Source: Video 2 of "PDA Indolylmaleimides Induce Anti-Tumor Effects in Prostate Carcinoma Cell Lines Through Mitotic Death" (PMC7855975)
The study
The authors test two synthetic indolylmaleimide compounds, PDA-66 and PDA-377, on cultured prostate carcinoma cells: two human lines (PC-3, LNCaP) and one dog line (CT1258). Treated cells are compared with cells given only the solvent, DMSO.

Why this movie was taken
It is one of a set of live imaging movies covering each line with solvent or compound. This one is most likely human PC-3 cells in PDA-66, probably 5 µM. The dose is unsure: the main text describes movies at 5 and 10 µM plus controls, but a longer supplementary list gives 0.25 µM for this number. Cells were seeded in a 96-well plate and compound was added about 24 h later. Single greyscale field, transmitted light, no fluorescent marker described. The printed clock (days:hours:minutes:seconds) runs from 0 to 3 days; 361 frames, so about 12 min apart if evenly spaced (the methods say 15 min). Scale bar 250 µm.

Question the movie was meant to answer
How do the shape, division, number and fate of the cells change, if at all, over 72 h in the compound?

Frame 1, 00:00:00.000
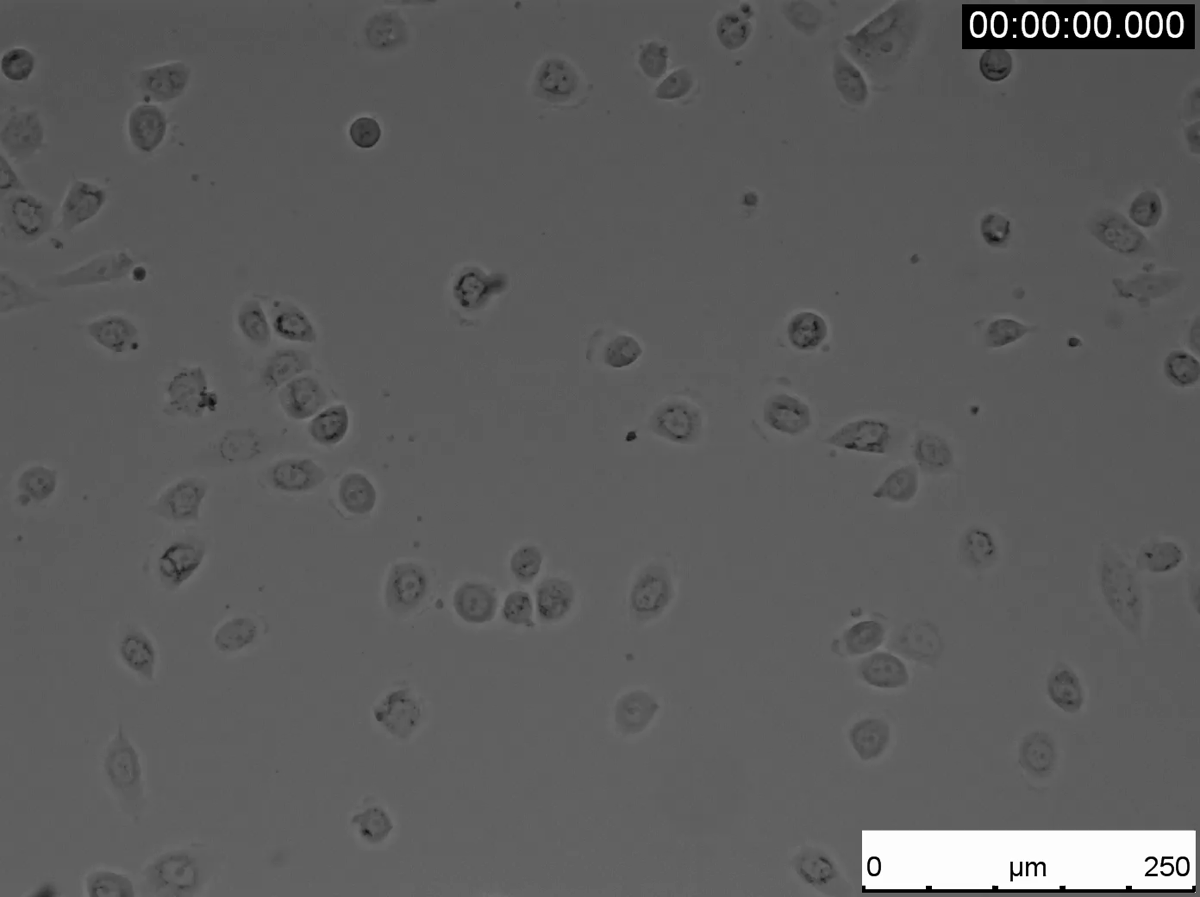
These are most likely PC-3 cells, an androgen-independent human prostate carcinoma line from a bone metastasis that lacks functional p53. Such cells normally grip the substrate through integrins, push out actin-driven lamellae, crawl, and divide roughly every one to one and a half days. To divide, a cell rounds up, builds a microtubule spindle, splits, and its daughters flatten again. Indolylmaleimides were developed as kinase inhibitors, notably of GSK-3β, but PDA-66 inhibits GSK-3β only weakly and has been reported to block microtubule polymerisation and cause mitotic arrest in other human cells (PMC3922486). The 72 h test is therefore whether cells still enter mitosis, complete it, and survive.

At the start, the population is sparse, with several dozen cells and ample free substrate, so crowding should not limit growth. Most cells are attached and modestly spread, oval or polygonal and about 30–40 µm long, with granules, probably organelles or vesicles, ringing a paler nucleus. A few are stretched or spindle-shaped, and some carry a thin, faint lamella to one side, consistent with crawling. In the DMSO movie, by contrast, many cells are already drawn-out spindles in the first frame. The plumper shapes here may therefore be an early response to compound already in the well, or only a difference between wells.

Touching pairs and short chains may be recent sisters, or simply neighbours that settled together. A few compact, smooth-edged round cells could be mitotic, poorly attached or dying; one frame cannot tell. Several ragged, granular cells suggest some stress already.

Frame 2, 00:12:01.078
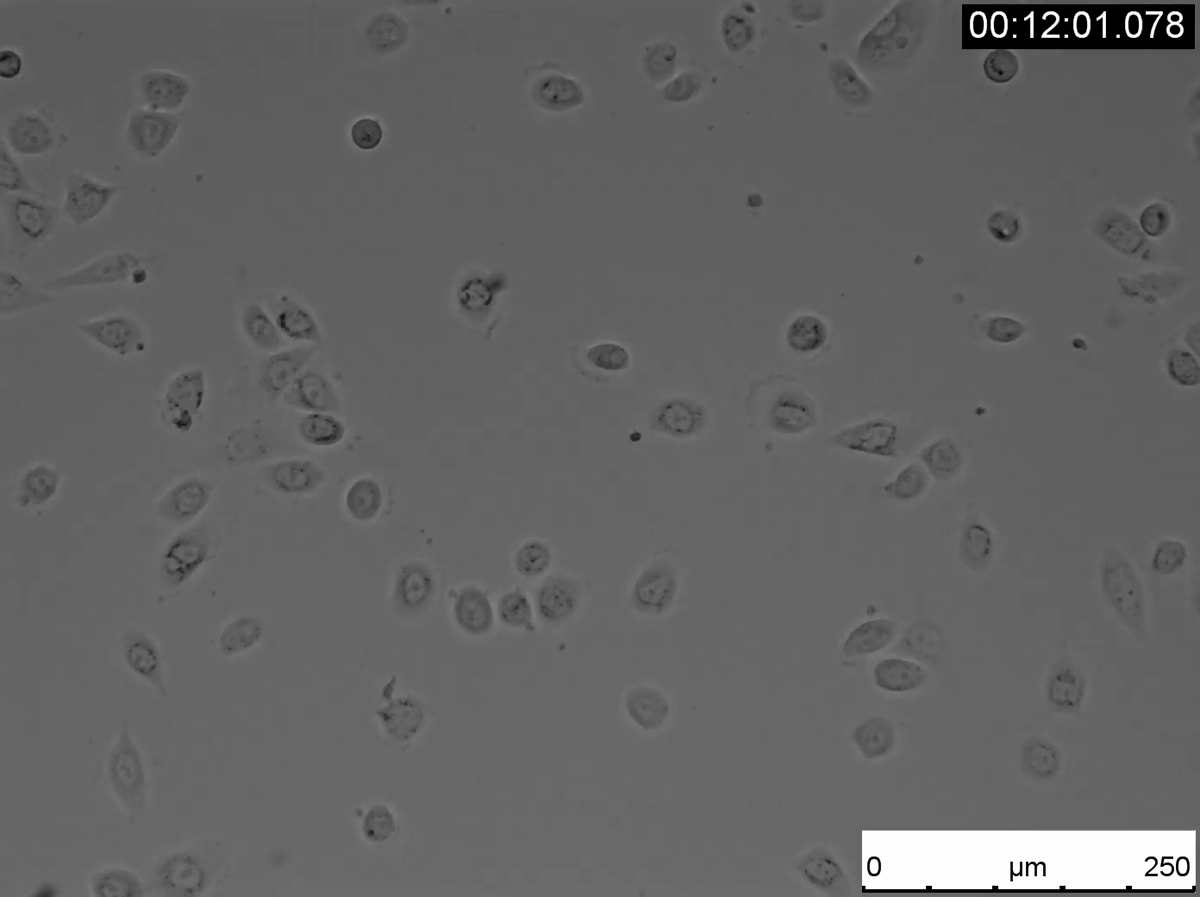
Over these 12 minutes, the cells remodel their edges while staying mostly in place, so the actin cytoskeleton and its adhesions are clearly active. One cell right of centre spreads a broad, thin lamella around much of its body, probably by actin polymerising against the membrane as new adhesions form. In the chain of touching cells, two middle members go from rounded to angular with tapered corners, as if gaining grip and pulling on the substrate. Two ragged cells also change: one draws in to a narrower, elongated body, and another extends a crooked process. They are therefore still motile or contractile, though stress-related blebbing remains possible.

Most cells shift together with the debris, which is stage drift rather than migration. No cell divides or clearly dies. Several compact round cells stay round, but human mitosis commonly takes about an hour, so this does not show arrest. Nothing here can yet be attributed to the compound.

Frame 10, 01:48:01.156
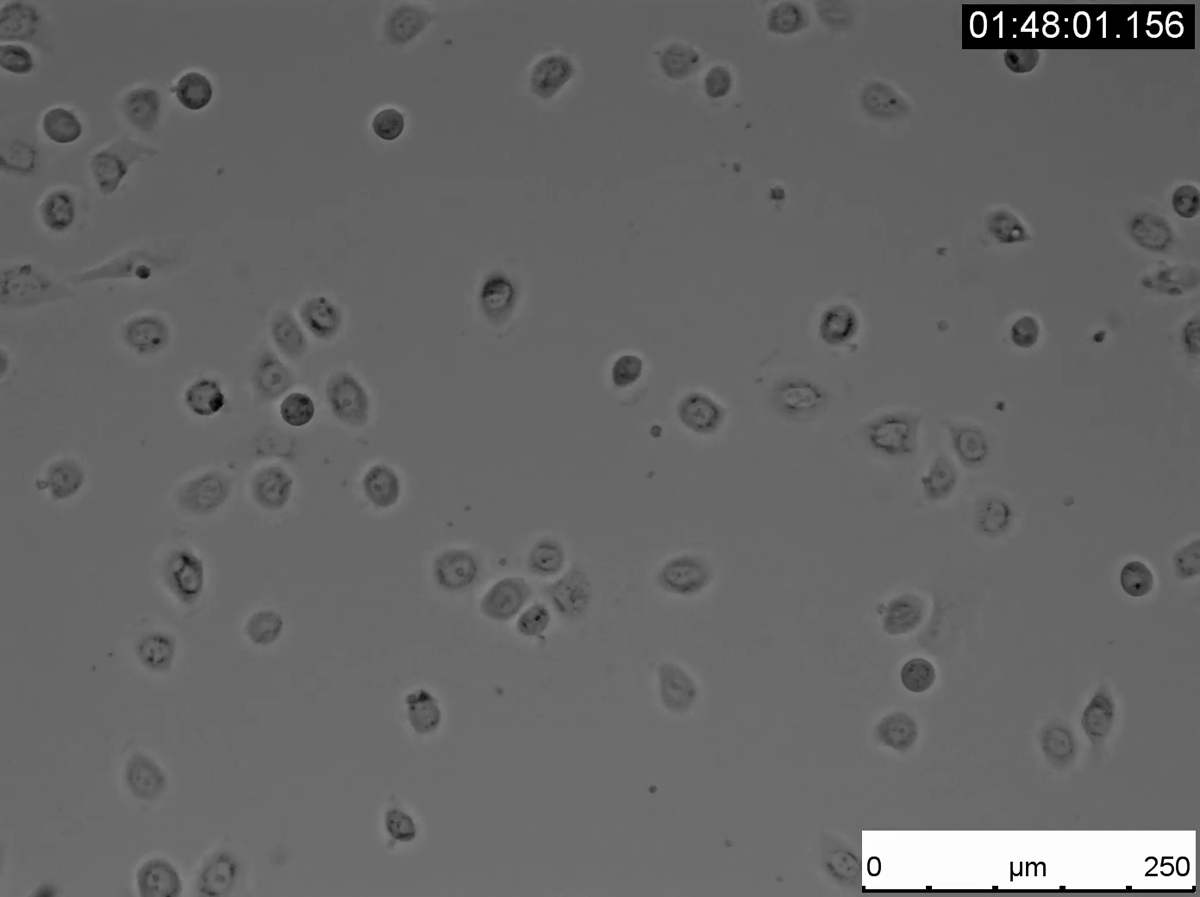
Several attached cells round up into smooth spheres during these 96 minutes, probably because they are entering mitosis, but none visibly divides. One member of the trio at lower right is round by about 1:00 and still round at 1:48. One member of the upper-left pair and one of the left-hand chain follow by 1:36, and a long, spread cell near the right edge collapses to a sphere between 1:36 and 1:48. Such speed fits the known programme: CDK1 helps dismantle adhesions while actomyosin tightens the cortex. Detachment or stress could look similar without a chromatin marker.

The newly rounded cells have been so for under an hour, so arrest cannot yet be claimed. The sphere at upper left, however, has stayed round since the start, over 100 minutes, suggesting delayed mitosis or poor attachment.

Other cells retract too: the broad lamella shrinks, and the ragged cell withdraws its crooked process. No cell clearly dies, and no control is shown here to tie this to the compound.

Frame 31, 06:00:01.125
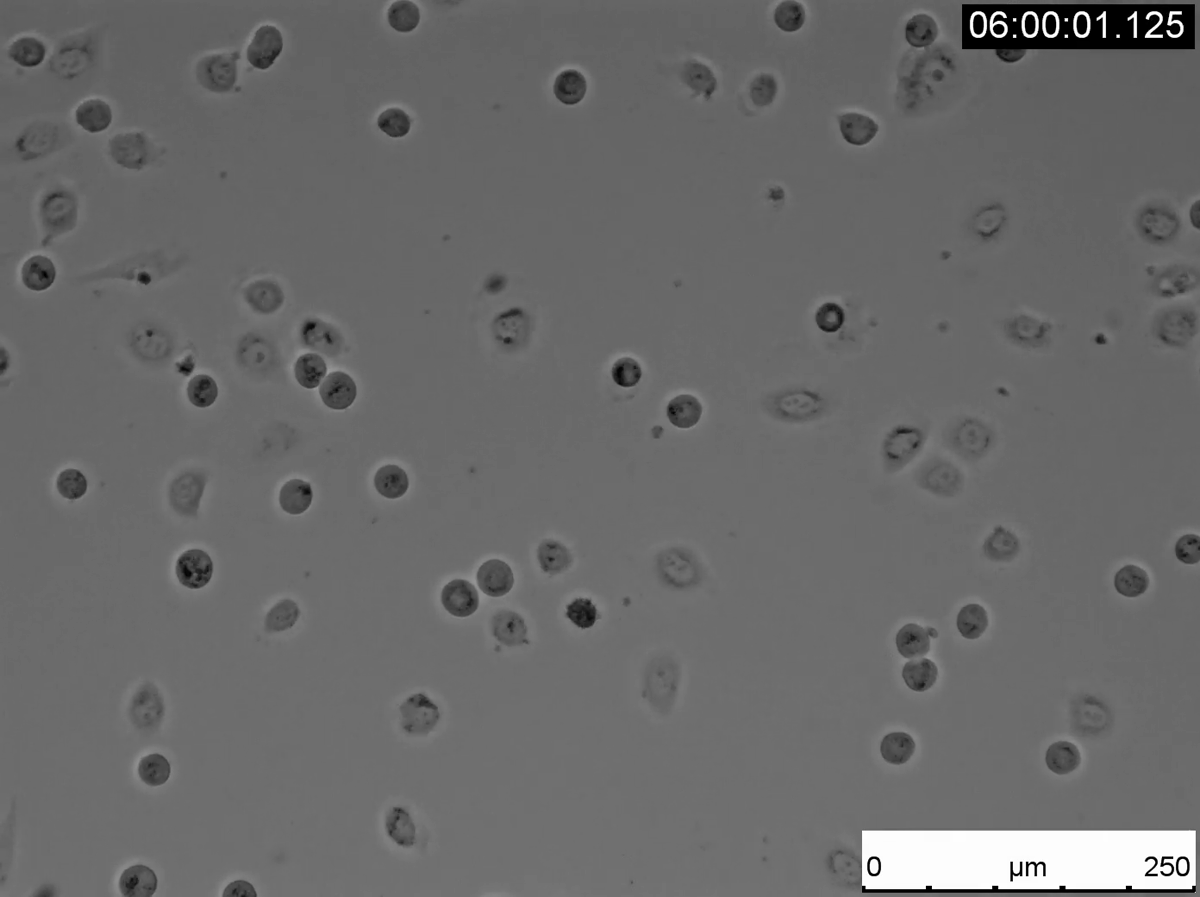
The cells are piling up in a rounded state they do not leave by dividing: spheres rise from roughly a dozen to about thirty, and I see no completed division. The lower-right sphere has now stayed round for about five hours, and the left-hand chain sphere for over four. In the DMSO movie, cells that round up over the same hours typically split into two equal daughters within about an hour, and the daughters soon flatten. The touching spheres in the chain and central cluster here are not sisters, because each neighbour rounds separately.

This fits stalled mitosis, probably because faulty spindles keep the assembly checkpoint on and hold back the anaphase-promoting complex. But with a cycle of 24–36 h, only about ten of these cells should enter mitosis in four hours, so some may be interphase cells losing adhesion. Microtubule loss can cause that by releasing GEF-H1 and activating RhoA contractility.

Rounding is not always final: one sphere right of centre re-spreads undivided between about 3:36 and 5:48, through slippage or late attachment. One flat cluster cell shrinks, then collapses by 4:36 into a dense, knobbly body, probably apoptotic. The DMSO field holds only a handful of spheres at 6:00, so this pile-up is not how the untreated culture behaves.

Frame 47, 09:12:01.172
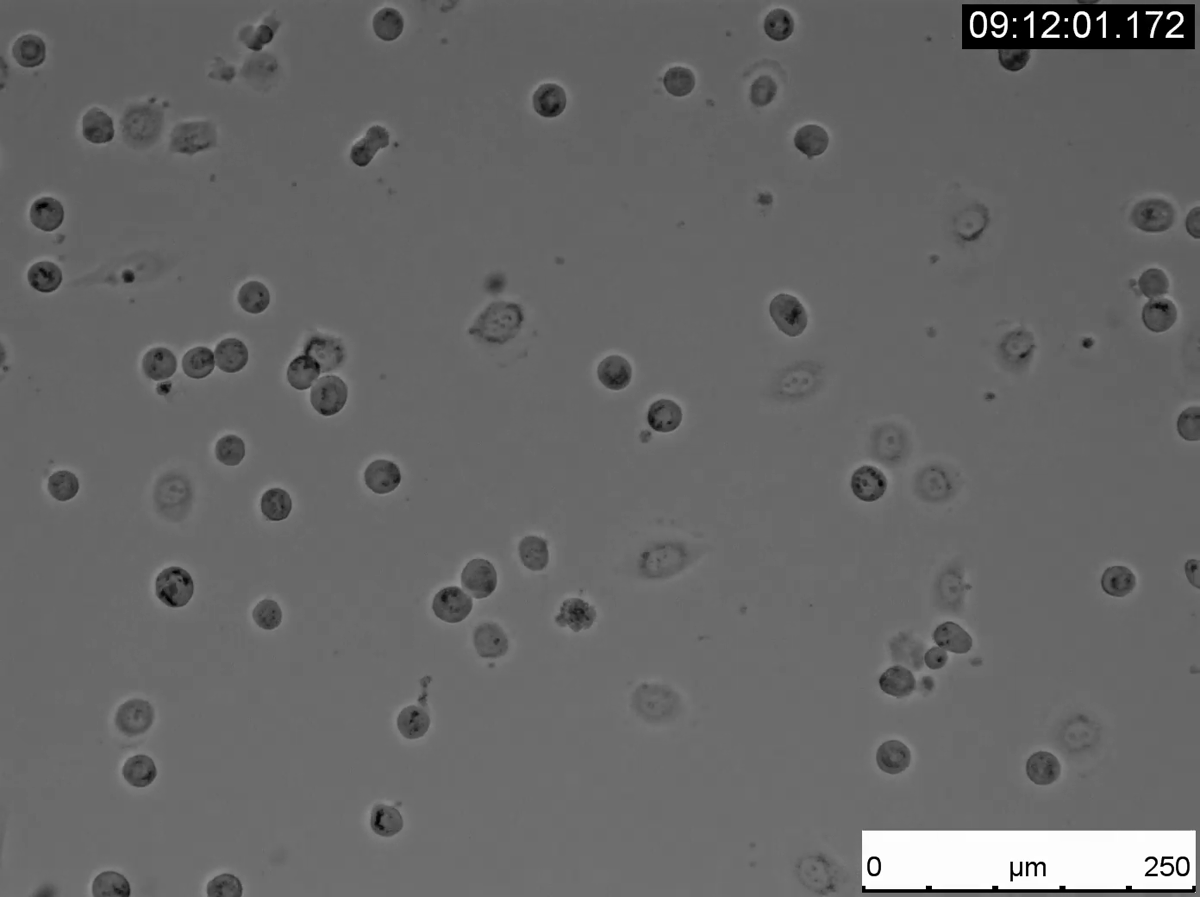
Rounding now dominates: roughly 45 cells, well over half the population, are spheres, and most earlier spheres have not divided. A flat, nearly invisible cell left of centre becomes a sphere within 36 minutes, and a ragged one rounds as fast, leaving a beaded tail, probably a retraction fibre still anchored to the substrate. Mitotic entry over nine hours, in an unsynchronised culture, should add only about twenty spheres, so the excess strengthens the idea that some are interphase cells losing adhesion.

Some spheres now change state, but abnormally. One at upper left elongates by 7:00, pinches into two lobes by 7:36 and still has not separated at 9:12, suggesting stalled cytokinesis, though a large cortical bleb is possible. Between 8:12 and 8:36 the middle sphere of the lower-right trio yields a pale, flattened part beside small dense bodies; another at upper left does likewise by 9:12. This may be unequal division after a faulty spindle, or fragmentation during death. The knobbly cell loosens further, consistent with death.

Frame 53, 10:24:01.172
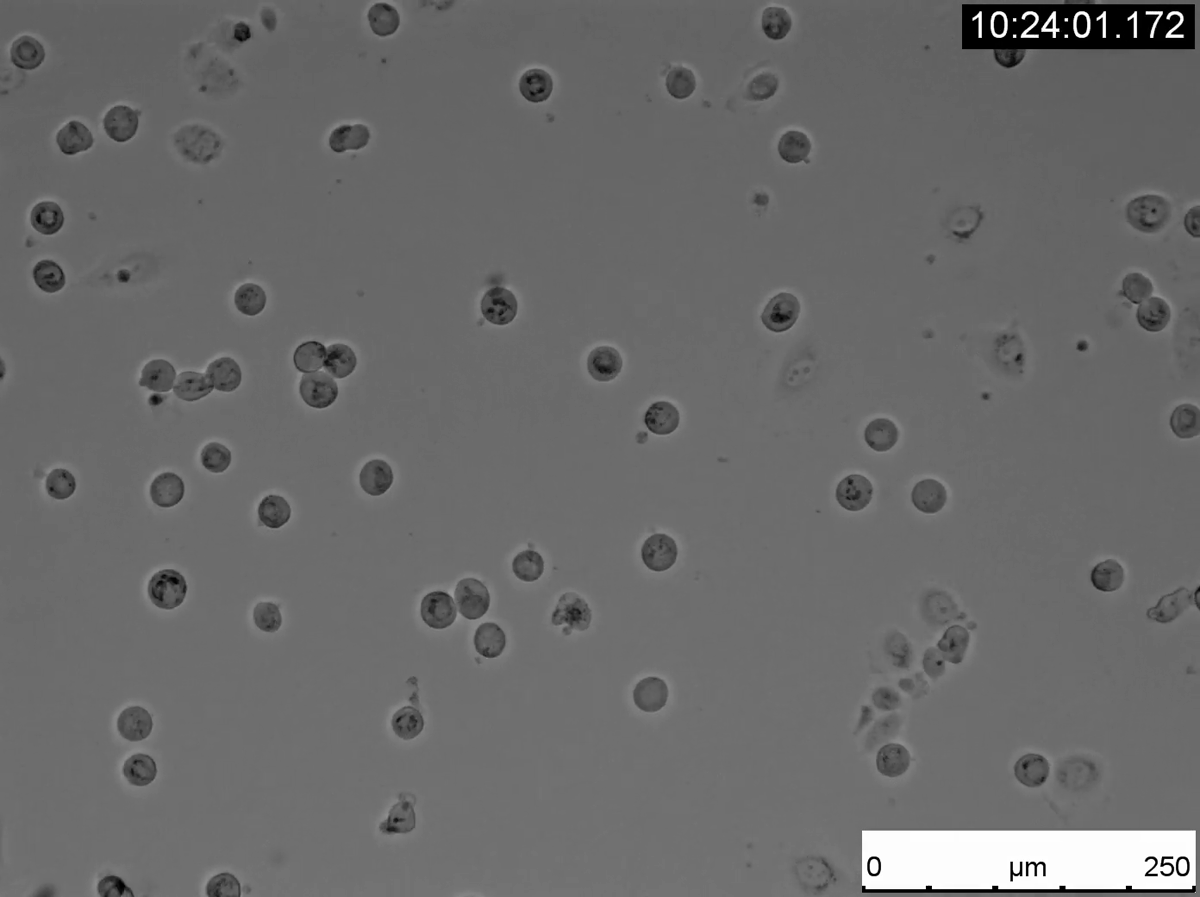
The remaining flat cells are letting go of the substrate while some spheres leave the round state abnormally. At least six flat or ragged cells round up in these 72 minutes, including the ragged central cell by 10:00 and two neighbours right of centre by 9:48 and 10:12. About fifty spheres now outnumber roughly ten flat cells. Normal mitotic entry would supply only two or three in this time, so loss of interphase adhesion probably contributes, perhaps through RhoA contractility.

In the lower-right cluster, a second sphere becomes ragged at 9:24 and breaks into unequal parts by 9:48; several parts then look pale and flattened. Re-adhesion would favour disordered, possibly multipolar, mitotic exit, but apoptotic fragmentation remains possible. A sphere near the bottom also turns angular and lobed by 9:48, without forming two daughters.

The upper-left bilobed cell is still joined almost three hours after pinching, strengthening the case for failed cytokinesis. I see no normal division.

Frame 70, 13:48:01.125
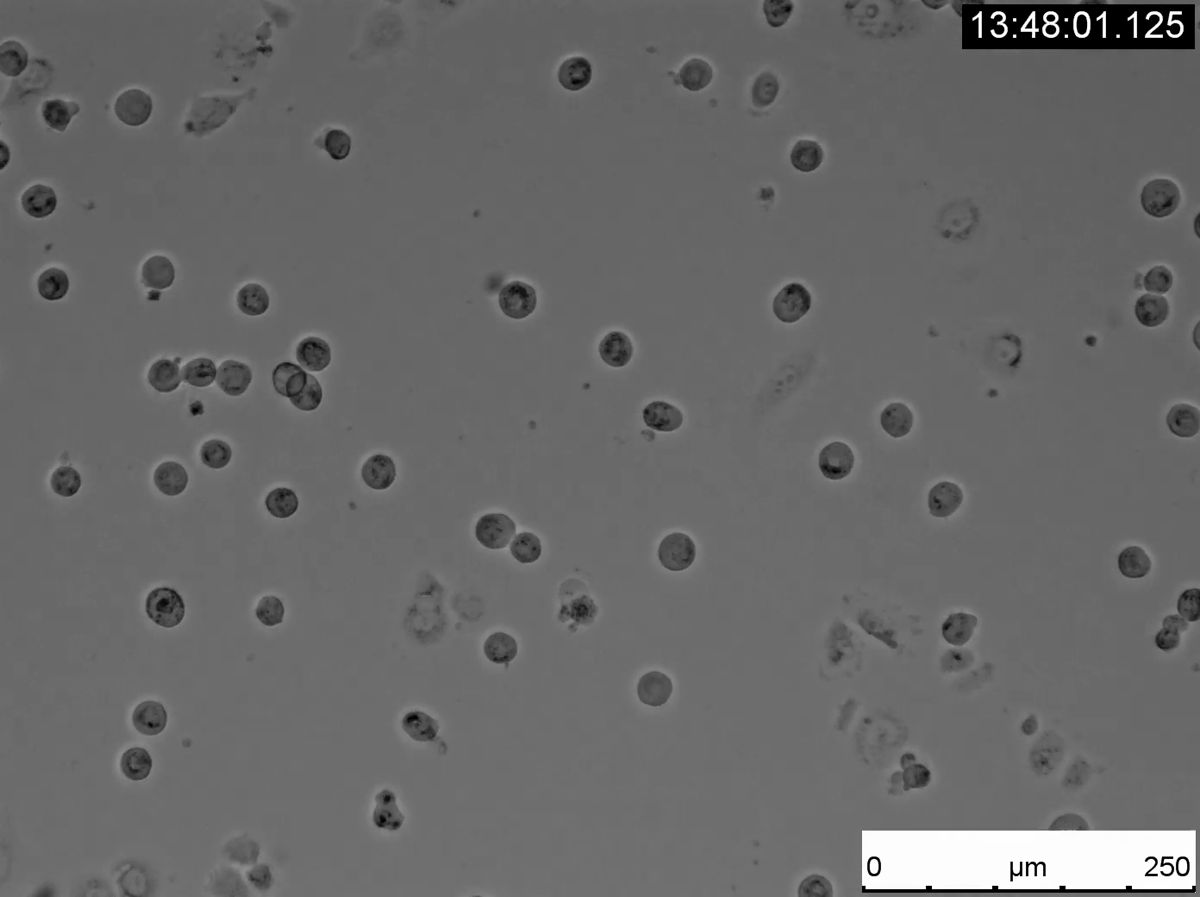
Long-held spheres are now leaving the round state by breaking apart, and many of the products grip the substrate again. In the central-left trio, one sphere becomes a clump of dense, unequal bodies by 11:00, and by 12:36 about three pale, flattening parts lie there; at least two remain at 13:48. A sphere near the lower right does the same by 12:00 and one at the bottom left by 12:36, and the last sphere of the lower-right cluster is lobed now. The change from intact sphere to clump takes about one 12-minute step. Re-spreading, with elongated older fragments, favours multipolar division or mitotic slippage with chaotic furrowing over plain apoptosis, though only DNA labelling could settle it.

The upper-left bilobed cell is a single compact body with a small pale lobe, so its furrow probably regressed, or the lobe was a bleb. The lobed cell near the bottom stays in one piece but draws into dense knobs; it may be dying or caught in a failed split.

Nearly fifty spheres remain, as flat cells still round up, one by 11:00. The left-hand chain sphere has now stayed round for about twelve hours, and I see no normal division.

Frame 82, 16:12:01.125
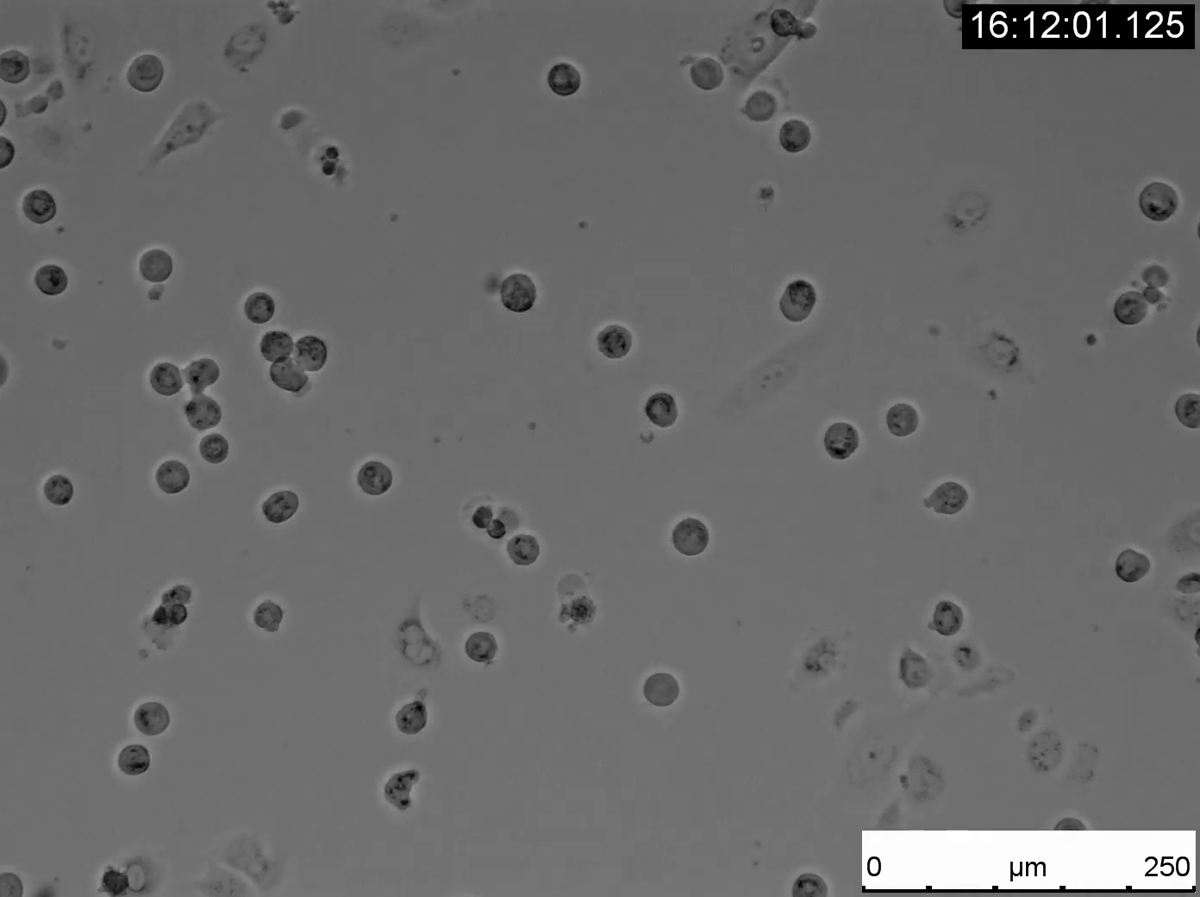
At least one arrested sphere proves to be mitotic. In the large sphere at lower left, dense central material resolves into a bar by 15:00, most likely chromosomes gathered at a metaphase-like plate. It keeps that plate to 15:36, then breaks into several unequal bodies by 15:48 instead of two daughters. Some spindle microtubules and kinetochore attachments therefore probably still work, so complete microtubule loss looks unlikely in this cell. Extra poles could explain the disorderly exit, and so could loss of chromosome cohesion, which is common when metaphase is prolonged in other human cells (PMC3149067); death in mitosis remains possible.

Other spheres break up separately: two at upper left by 15:00, one in the central pair by 15:24, and one near the right edge by 15:36. This suggests cells reach their limit individually. One of the two at upper left is the formerly bilobed cell, so its failed split was followed by a second, multi-part one. Most products remain dense clumps, while older lower-right fragments stay attached and spread.

A broad flat cell at the top appears to crawl roughly 90 µm, so adhesion and actin-driven motility persist in some cells. About forty spheres remain, with no normal division seen.

